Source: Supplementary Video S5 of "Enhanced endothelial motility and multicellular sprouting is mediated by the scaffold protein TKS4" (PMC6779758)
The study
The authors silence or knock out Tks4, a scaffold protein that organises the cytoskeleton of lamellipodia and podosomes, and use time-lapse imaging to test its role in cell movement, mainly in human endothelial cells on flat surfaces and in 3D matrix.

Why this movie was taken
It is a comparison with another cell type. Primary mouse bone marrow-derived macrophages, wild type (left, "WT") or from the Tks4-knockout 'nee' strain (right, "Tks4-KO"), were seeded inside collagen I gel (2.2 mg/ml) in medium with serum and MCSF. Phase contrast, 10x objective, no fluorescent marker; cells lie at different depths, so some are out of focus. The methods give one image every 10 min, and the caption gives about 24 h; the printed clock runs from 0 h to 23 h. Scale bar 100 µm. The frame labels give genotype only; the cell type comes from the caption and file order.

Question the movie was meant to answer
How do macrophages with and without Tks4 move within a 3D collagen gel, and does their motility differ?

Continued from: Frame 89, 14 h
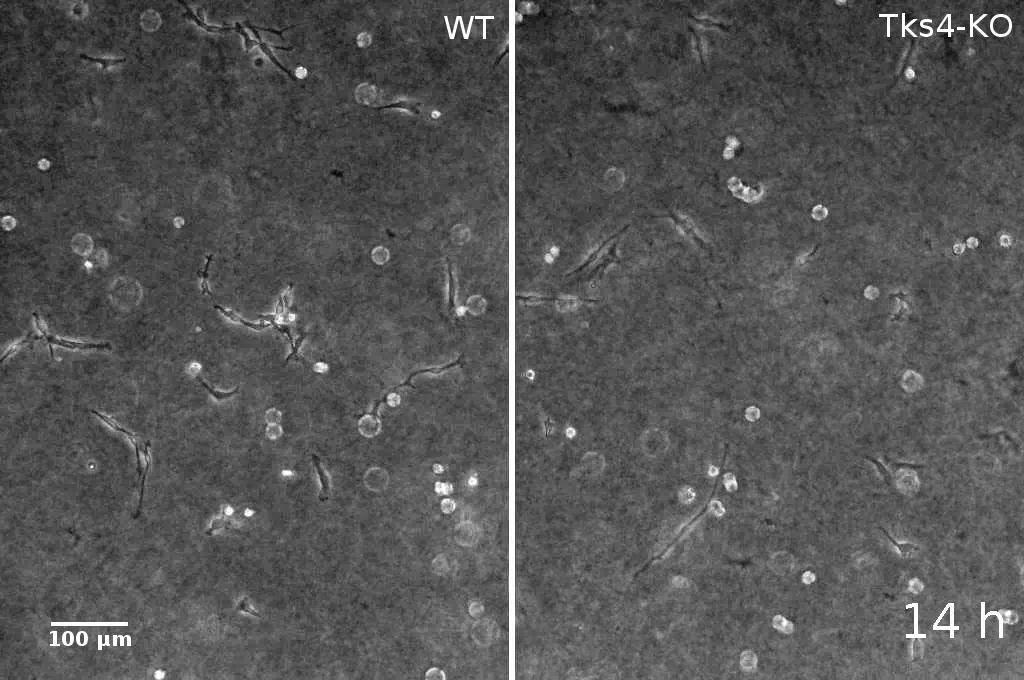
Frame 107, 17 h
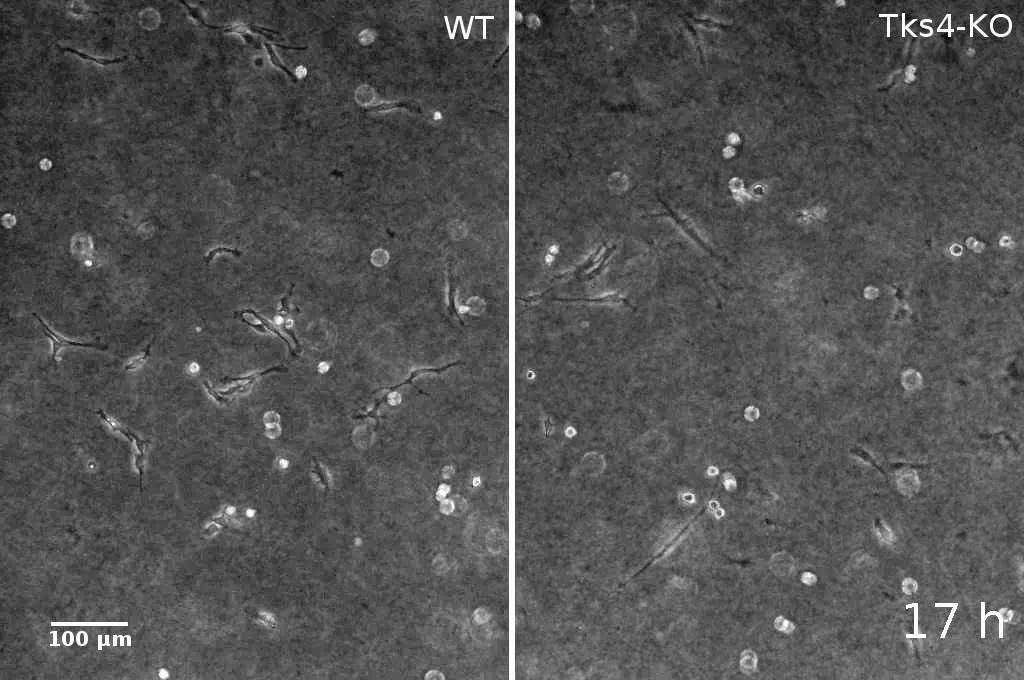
Macrophages of both genotypes now spend much of their effort on excursions that cancel out, so remodelling outpaces net travel. At lower left, the long wild-type outline proves to be at least two cells in line: the lower one advances its tip about 80 µm over two hours and a clear gap opens behind it for a time, then it runs back to its neighbour within the next hour, probably as the new adhesions fail and actomyosin pulls it in. Arms from the central group reach the curved cell below, withdraw, then an elongated cell appears there again. At left, a spindle parts from a branched neighbour, turns and compacts; overlap probably hid it, since no mitotic rounding is seen.

Without Tks4, the earlier traveller swings its axis steeply and back with little displacement, while the long lower spindle keeps its upper arm for more than half of the interval and then loses it, shortening from about 200 to 160 µm. The small roaming knockout cell migrates to a round refractile one, leaving a single irregular body: overlap, spreading or phagocytic uptake are all possible. Knockout motility persists, but directional persistence looks limited in both genotypes.

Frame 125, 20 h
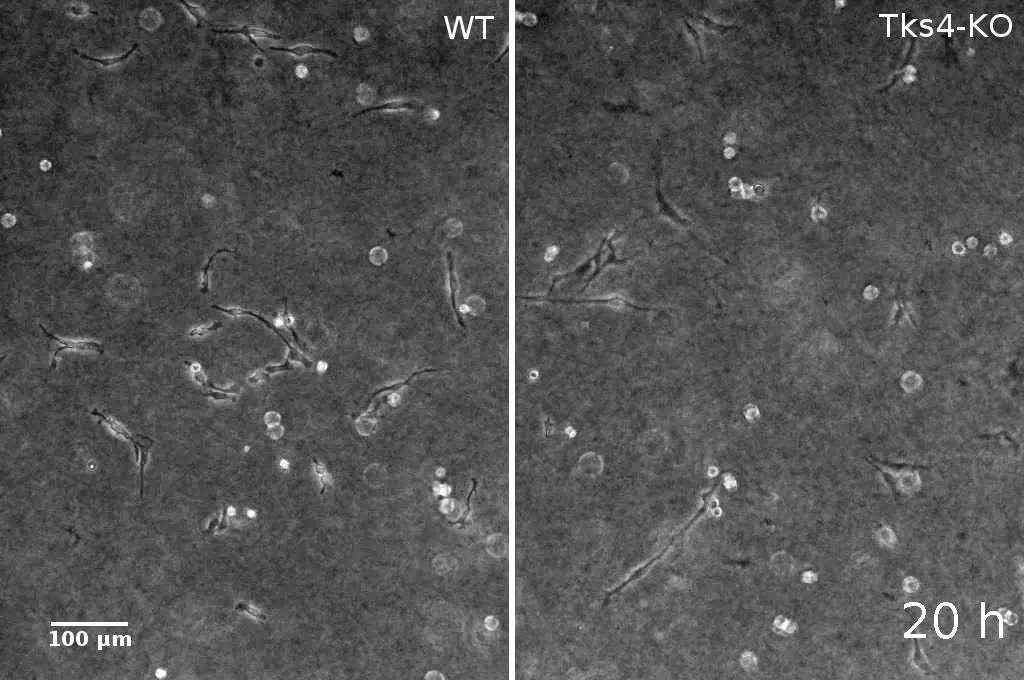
Wild-type macrophages are again converting probing into travel, in short bursts. At left, a small macrophage stays put for nearly two hours and stretches between the branched cell and the central group. It then shifts its body toward the group with a thin tail trailing, and finishes compact about 80-90 µm from its start, so the rear probably lost its grip while the front held. A process linking the branched cell to the field edge lasts about an hour, then is gone within half an hour. Others only pivot: the curved cell above the group swings between axes around one place. The lower-left pair lengthens end to end to about 200 µm, then draws in again. Beside the right-hand clump, a newly extended cell shows that late engagement is not peculiar to knockouts.

Without Tks4, the earlier traveller keeps swinging its axis without net gain. Beside the long lower spindle, a cell that had been round and still since 0 h darkens, flattens and spreads within about half an hour, and a branched cell then lies against the spindle's upper end with an arm between the round cells. The spindle's upper arm therefore seems to regrow, from about 160 to over 200 µm overall, but most of the gain probably belongs to this newly spread neighbour. Late engagement thus occurs without Tks4, though this interval's clearest run is wild type.

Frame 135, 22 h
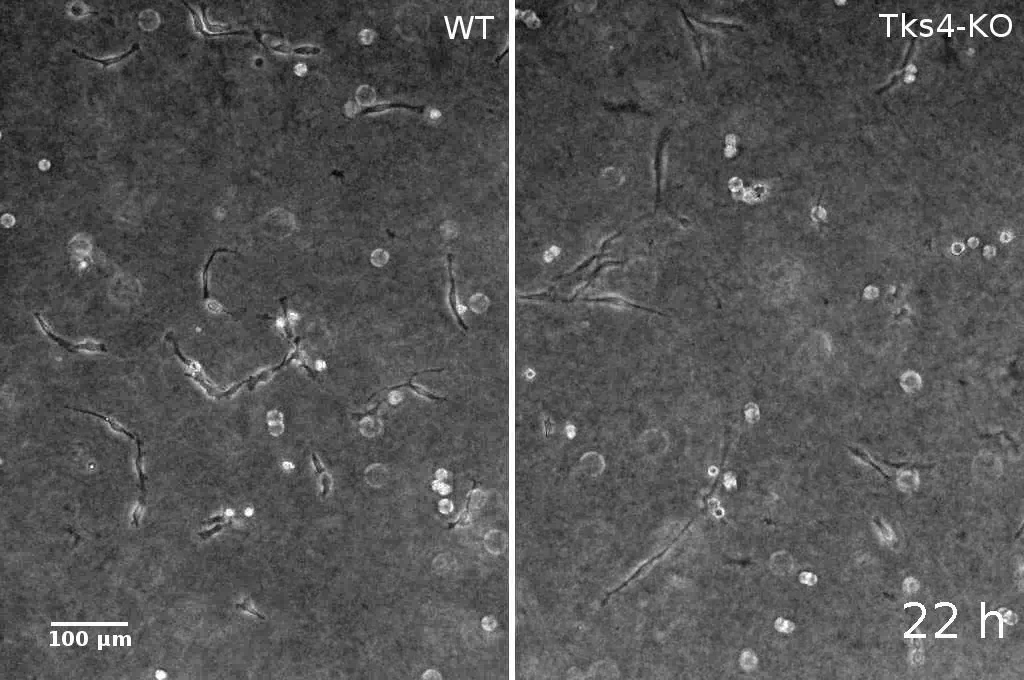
Macrophages of both genotypes keep exchanging contacts, and a knockout cell is travelling again. The traveller, if it is the same cell, stops merely pivoting and shifts its body about 45 µm, with a thin tail trailing behind it for much of the interval before it shortens. A small compact body is left where the tail ended, so part of the tail may have been a second cell. If not, the order suggests the front holds while contraction slowly frees the rear, without requiring Tks4. The long lower knockout spindle keeps its far end anchored, while the cell spread against its upper end sends out a side arm of about 60 µm and withdraws it within an hour. A blurred round knockout cell becomes elongated, while a small branched one compacts.

At lower left, the wild-type pair overlaps and crosses, separates, then lines up end to end again; the lower one then reaches about 40 µm further. The central group withdraws its long upper arm early, and a second process there soon disappears. Meanwhile, its lower bridge forms, breaks and reforms, so these links look like brief contact or overlap. The small recent migrant vanishes early, by joining the group or leaving focus. Equal speed remains untested.

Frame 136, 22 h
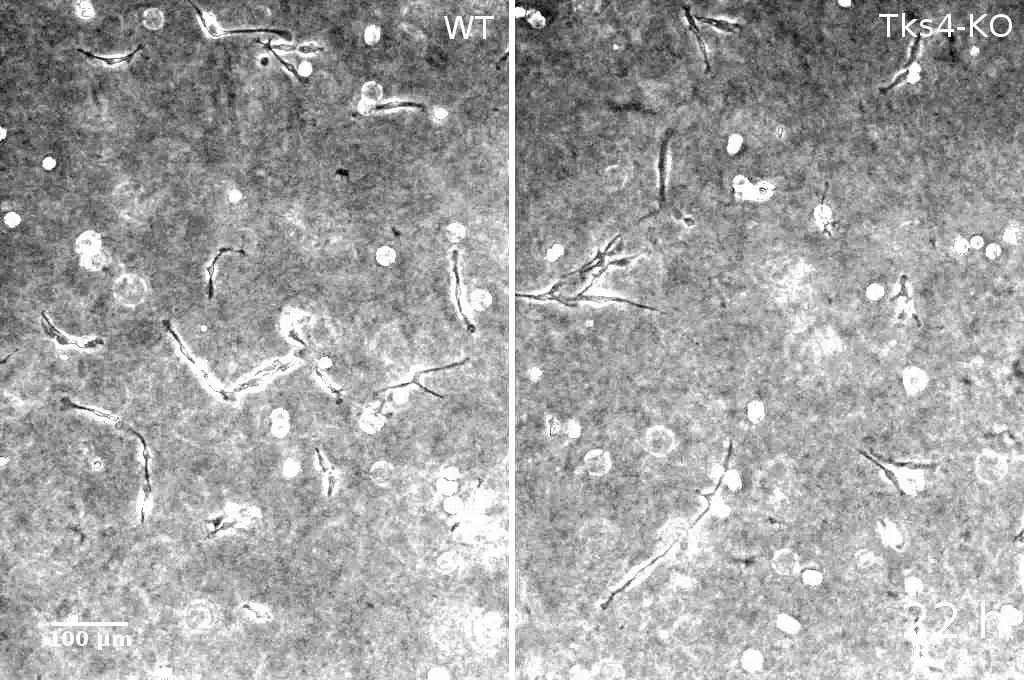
Macrophages of both genotypes are still probing at the end of the recording, within less than an hour of the last note. In the wild-type central group, the short lower arm separates as a spindle about 50 µm long beside a small round cell, so it was probably another overlapping macrophage leaving. To its right, the forked cell extends one upper arm by about 25 µm while its lower arm holds or slightly shortens, as expected if grip decides which actin-driven arm survives. The curved cell above the group loses the rounded body at its lower end, by redistribution or departure of a second cell.

Without Tks4, a blurred compact cell becomes branched, about 65 µm long, and a round one shows processes on opposite sides; the abrupt brightening and possible refocusing may exaggerate both, and broad halos are not spreading. Knockout cells thus retain protrusion and migration here, but equal motility would require tracking of many cells.

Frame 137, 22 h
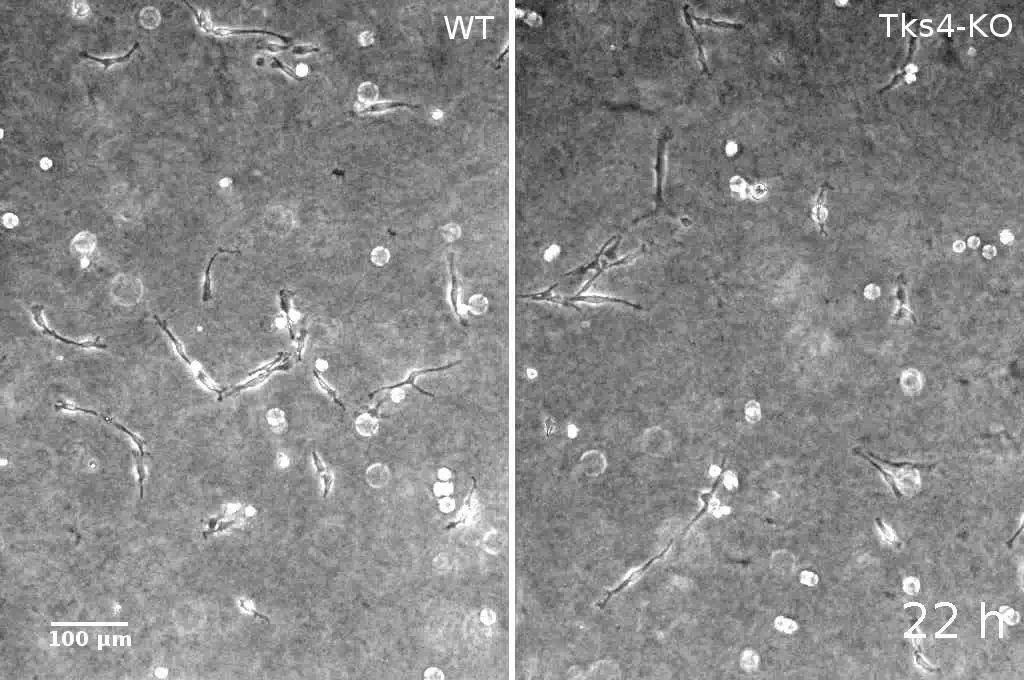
Macrophages of both genotypes make small adjustments to their arms, with no clear new travel; the whole field shifts slightly, and restored contrast and focus account for most of the apparent change. At left, the branched wild-type macrophage stretches by about 20 µm, while the lower cell of the lower-left pair draws back its far tip by roughly 30 µm, probably as that adhesion yields to contraction. At the central group's upper right, the blurred mass resolves into an elongated cell with two small refractile bodies and a short separate spindle, further evidence that several cells overlap there rather than one branching.

Without Tks4, the long lower spindle shortens its upper arm by about 20 µm while the other end holds. The round cell's opposite processes and the branched outline farther right remain visible in normal contrast, so the last note's protrusions were not just a brightening effect. Equal motility still cannot be judged.

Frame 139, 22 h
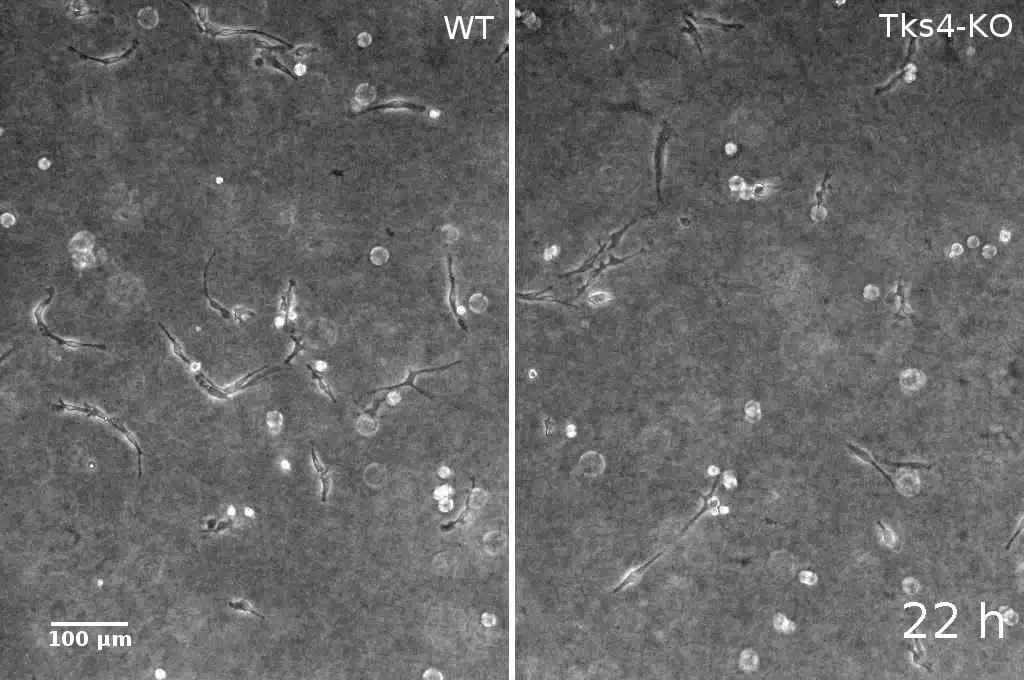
Macrophages of both genotypes again show how quickly a protrusion can be made and lost, over about twenty minutes. In the wild type, the curved cell above the central group and the clustered cell with two refractile bodies become joined by a thin, bent process. That link then parts, leaving the curved cell's lower end about 50 µm nearer the cluster and the clustered cell upright again. This is probably contact without lasting adhesion, though which cell built the bridge is unclear. The lower-left pair draws in its lower tip by about 25 µm.

Without Tks4, a long arm beside the ruffled cell holds at first, then abruptly gives way to a compact refractile body, probably by adhesion release and actomyosin contraction; premitotic rounding is possible but unproven. The long spindle's lower end, previously anchored, also retracts about 25 µm late. Meanwhile a knockout cell in the upper clump starts to spread sideways, so late engagement continues. Net travel remains small in both.

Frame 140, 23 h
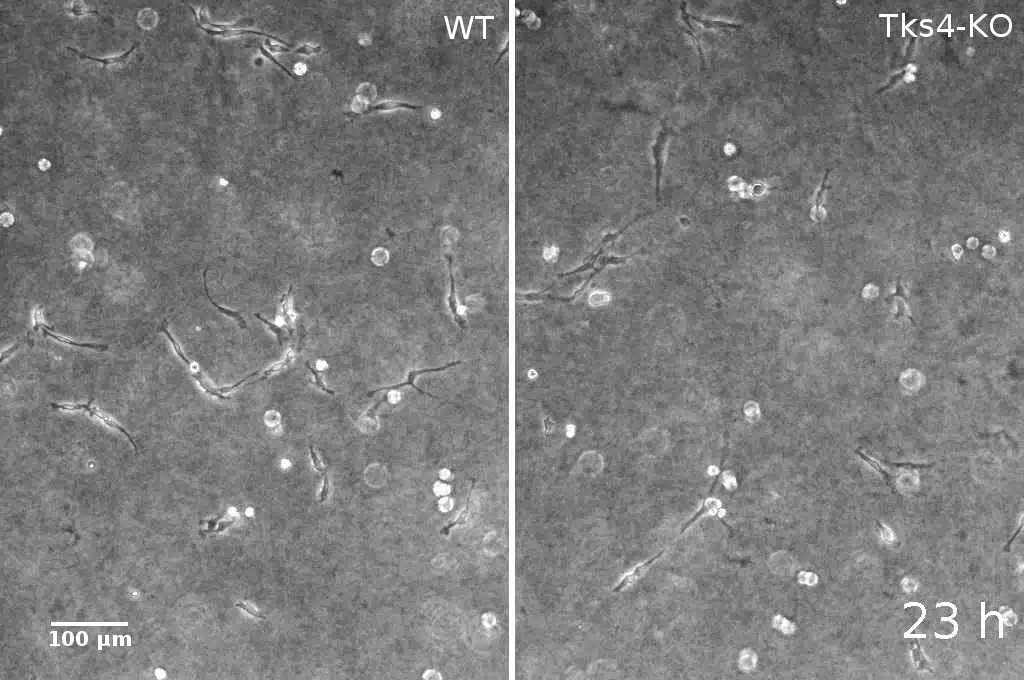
Macrophages of both genotypes are still trading one protrusion for another, with short displacements at most. In the wild type, the left branched cell pulls its upper arm into a compact, refractile body while its right tip holds, probably because actomyosin contraction frees only the weaker anchor. The lower-left pair draws in its far tip by another 35 µm or so. The frilled body at the curved cell's lower end is gone, and a short spindle now abuts the central cluster about 35 µm away. A second macrophage may have crossed, although the cluster could instead have grown a new arm.

Without Tks4, the upper-clump cell has rounded up again, so the engagement reported last time was only a brief attempt. The refractile cell by the ruffled one stays round, with no division seen. The long spindle, or the cell spread against its upper end, sends a thin arm past the round cells and a short side branch. Protrusion and retraction thus continue without Tks4, but equal speed needs tracking of many cells.

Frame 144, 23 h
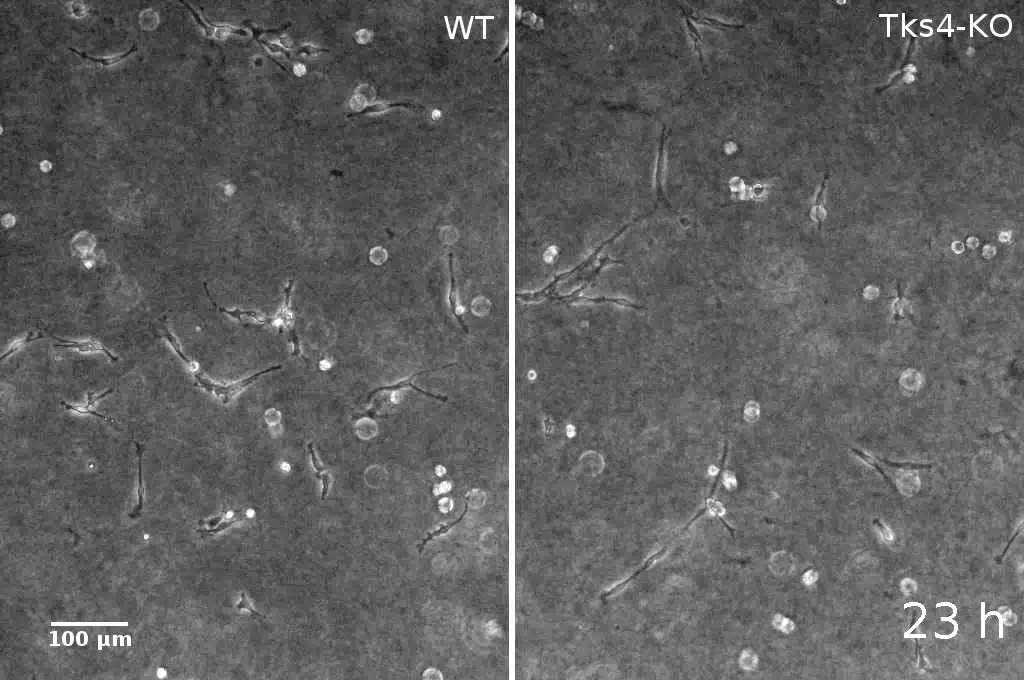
Macrophages of both genotypes recover quickly from contraction, and a wild-type cell makes a fast burst of movement. The lower-left pair first compacts, then its lower member separates and drives its front about 90 µm away within roughly 20 minutes. The front then holds while the thin link behind it parts, leaving a spindle about 100 µm long. Probably new actin-driven grip lets contraction free the rear. In the central group, the lower bridge breaks: the V-shaped cell keeps a shorter arm, while the body at its right end shifts past the round cell to the cluster. The curved cell and cluster link again, for longer this time, and the left cell's refractile body re-spreads.

Without Tks4, the refractile cell by the ruffled one re-extends almost at once, its tip gaining about 45 µm, with no division seen. Its earlier rounding was therefore probably reversible contraction, not preparation for mitosis. Rapid respreading does not require Tks4, but equal speed remains untested.

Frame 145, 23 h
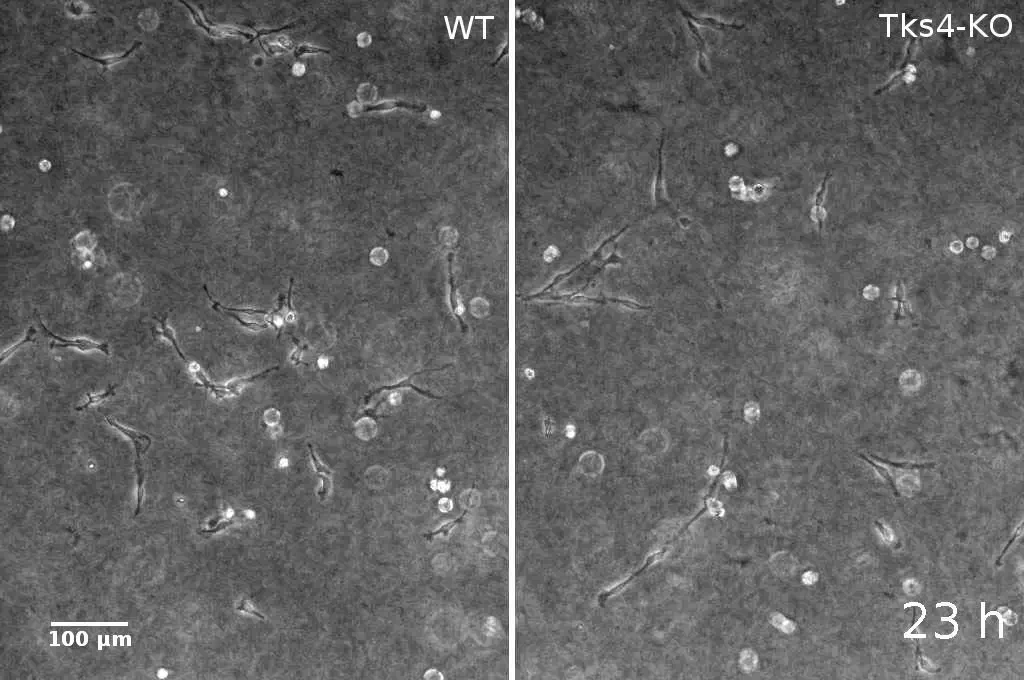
Macrophages of both genotypes keep breaking and rebuilding contacts around anchors that hold. The wild-type lower-left spindle keeps its lower tip fixed, but its upper end broadens at a bend and gains an arm of about 60 µm, pointing back toward its former partner. That partner loses its lower arm and compacts, so the last burst did not continue. Probably actin pushes out a new front where grip is available, although part of this arm could belong to the partner. At left, the cell beside the edge macrophage sends a thin process about 45 µm upward while the edge cell withdraws its tip slightly. In the central cluster, the lower arm separates as a small branched body, again suggesting overlapping cells.

Without Tks4, the long link from the ruffled cell to its upright neighbour disappears over roughly 50 µm, and the long spindle's short side branch is lost while its main ends hold. Selective release thus persists without Tks4, with little net travel; equal motility remains unmeasured.

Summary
Macrophages in collagen extend actin-driven arms between the fibres. Arms that grip probably serve as anchors while actomyosin contraction withdraws the others or pulls the body forward. At 0 h both populations were mixed, with many round cells and more elongated cells in the wild-type field. During the first hour, cells mostly probed, rebuilding arms within tens of minutes; one image near 0.8 h repeats the first and carries no new information. From 1 to 5 h, probing became travel over tens of micrometres, often followed by reversal. Two knockout cells round since 0 h spread at about 6-7 h. One knockout cell ran about 90-130 µm (9-11.5 h), then went back about 100 µm by 13 h, so it gained little net ground. The wild-type central and lower-left groups each proved to be several macrophages that linked and parted. From 15 h, excursions often cancelled out, with bursts in the wild type: one cell moved 80-90 µm near 20 h and another drove its front forward about 90 µm near 23 h. Many round cells stayed put and the gel did not drift, so these movements are the cells' own.

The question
The movie answers this partly. Macrophages with and without Tks4 extend, retract, turn and relocate by similar cycles, so Tks4 is not strictly required for movement in this gel. But the wild-type field is more motile, as the authors' caption says. Roughly 2.4-3.6 times more of its area changes over intervals from ten minutes to three hours, and cell-sized objects moving faster than 8 µm per hour make up 15-24% of automatic track time, against 8-13% without Tks4. Most of this reflects more active cells and more arm area in the wild-type field (about 2.6 times as much). Among moving objects, hourly displacement (about 11-15 µm) showed no consistent difference, and an arm was similarly likely to persist for an hour (about 30%). So the movie shows fewer motile knockout cells, not clearly slower ones. With one field per genotype, overlapping cells, depth differences and fragmented tracks, it cannot show that Tks4 loss is the cause.

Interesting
At least three knockout cells round at 0 h spread only hours later, two at 6-7 h and one at 18-19 h. In HeLa cells, Tks4 knockdown impairs lamellipodia and spreading (PMC3160312), so Tks4 might speed first engagement with collagen without being essential. I am confident of the late spreading but not of a genotype effect, since a wild-type cell also spread late. Spreading times could be scored across many fields with a viability dye and Tks4 re-expression.

Macrophages repeatedly met end to end and parted, in the wild-type central and lower-left groups and, by 22-23 h, in a knockout group at the left. This could reflect attraction, shared fibre tracks or chance overlap; confidence is low. Confocal tracking with mixed membrane labels, compared with randomised paths, would help.

Some cells reused a path: the knockout bipolar cell went out and back along nearly the same line at 3-5 h and probably again at 9-13 h, and the wild-type lower-left cells repeatedly ran down and up one track. Aligned fibres or opened channels could guide this. I am fairly sure of the reuse and unsure of the cause. Collagen reflection imaging, with and without protease inhibitors, would test it.

